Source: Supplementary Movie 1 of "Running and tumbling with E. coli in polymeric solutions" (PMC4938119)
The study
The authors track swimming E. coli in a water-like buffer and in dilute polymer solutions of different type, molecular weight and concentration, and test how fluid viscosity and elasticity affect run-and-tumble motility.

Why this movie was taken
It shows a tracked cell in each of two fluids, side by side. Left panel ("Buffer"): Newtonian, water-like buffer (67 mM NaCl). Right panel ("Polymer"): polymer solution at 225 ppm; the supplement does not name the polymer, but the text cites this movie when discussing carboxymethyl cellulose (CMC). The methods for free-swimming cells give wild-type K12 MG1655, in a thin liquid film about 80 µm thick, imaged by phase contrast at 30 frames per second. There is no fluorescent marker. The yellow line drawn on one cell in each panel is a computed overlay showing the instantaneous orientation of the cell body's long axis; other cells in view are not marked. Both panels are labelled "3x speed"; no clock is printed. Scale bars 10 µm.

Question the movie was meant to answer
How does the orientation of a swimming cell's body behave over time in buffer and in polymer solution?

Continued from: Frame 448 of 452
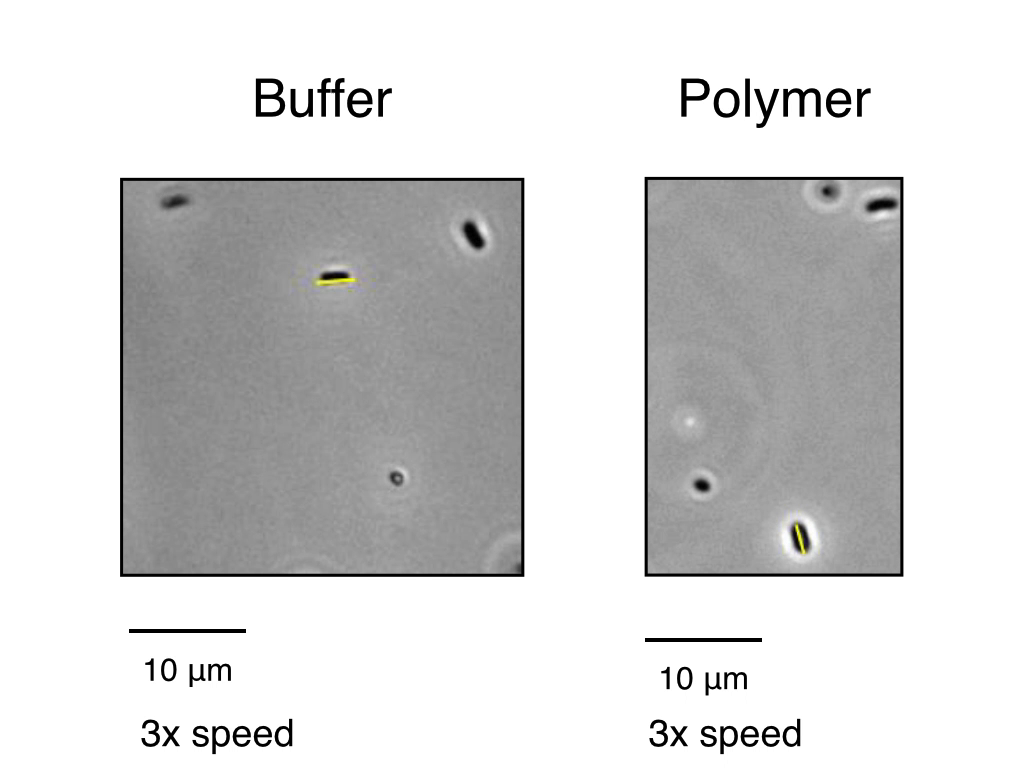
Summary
E. coli swims by rotating helical flagella, which gather into a bundle during runs. Body and bundle counter-rotate, and off-axis thrust makes the body wobble. Flagella are unresolved here, so their state is inferred from the body.

The buffer cell swung back and forth about 20 times, by about 50° on average, with a steady interval of about 22 frames. It advanced about 24 µm net by frame 445. The regular returns favour wobble over tumbling. Its path meandered under the wobble: about 10° from upright at first, 45–50° by frames 64–124, 10–20° again by frames 151–244, then gradually over to about 70° by frame 442. Between about frames 240 and 370 its headway roughly halved while the wobble kept its rhythm. The last outward swing (frame 445) came near the expected time but is unresolved because the panel then froze.

The polymer cell advanced about 27 µm between frames 1 and 148, its body close to its path and curving only gently, while its rate fell by about a third. Its clip then restarted at frames 151, 298 and 445, so it provides one run. I saw no clear tumble in either fluid.

Each camera image is held for three file frames. If images were taken at the published 30 per second, the polymer cell averaged about 17 µm/s and the buffer cell about 6 µm/s over frames 1–148, and the wobble appeared near 4 Hz. The compact buffer neighbour and the unmarked rod would then diffuse at about 0.3 µm²/s, reasonable for bacteria in water. The "3x speed" label does not settle the time base, and a faster body rotation could appear slowed at this image rate.

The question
Partly answered. In buffer, the body axis oscillates widely and regularly around a slowly meandering heading (frames 1–445). In polymer, the axis stays between about 2° and 18° from upright, scattering by only 2–3° around a smooth curve (frames 1–148). This agrees with the supplement's wobble amplitudes, over 20° in buffer and below 5° in polymer.

The difference is clear for this pair and fits the authors' proposal that polymer stress suppresses wobble. It does not establish the cause: there is one cell per fluid, the polymer run is looped, and flagellar arrangement, body shape, viscosity and elasticity may all differ. In other work, colloids that do not deform elastically also reduced wobble and raised speed [PMC9251625], so elasticity may not be required. Tumble frequency cannot be compared.

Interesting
1. The polymer cell travels about 2.7 times as far as the buffer cell over frames 1–148 (27 versus 10 µm). Better alignment could reduce drag, or this buffer cell could be a weak swimmer. I am confident of the distances if both panels share a time base, but unsure of the cause. Track many cells, and image labelled flagella, in polymer, in viscosity-matched Newtonian fluid and in colloid suspensions.

2. The buffer cell loses headway (about frames 240–370) without losing wobble, and its path turns gradually from about frame 240 without an evident tumble. Opposing drift may explain part of the lost headway; weaker thrust or a bundle rearrangement are alternatives. The unmarked rod turns as much in a similar time, so rotational diffusion could explain the turn. I am confident of both changes, with low confidence in their causes. Track smooth-swimming cheY mutants in three dimensions with labelled flagella.

3. An unmarked buffer rod rotates nearly in place throughout, typically by about 20° over five images and irregularly, with no fixed rhythm. It may be non-motile and so report Brownian rotation; moderately likely, although weak flagellar activity is possible. The tracked cell swings about 50° in four images, regularly, which is hard to explain by Brownian rotation. Compare with paralysed motA cells.

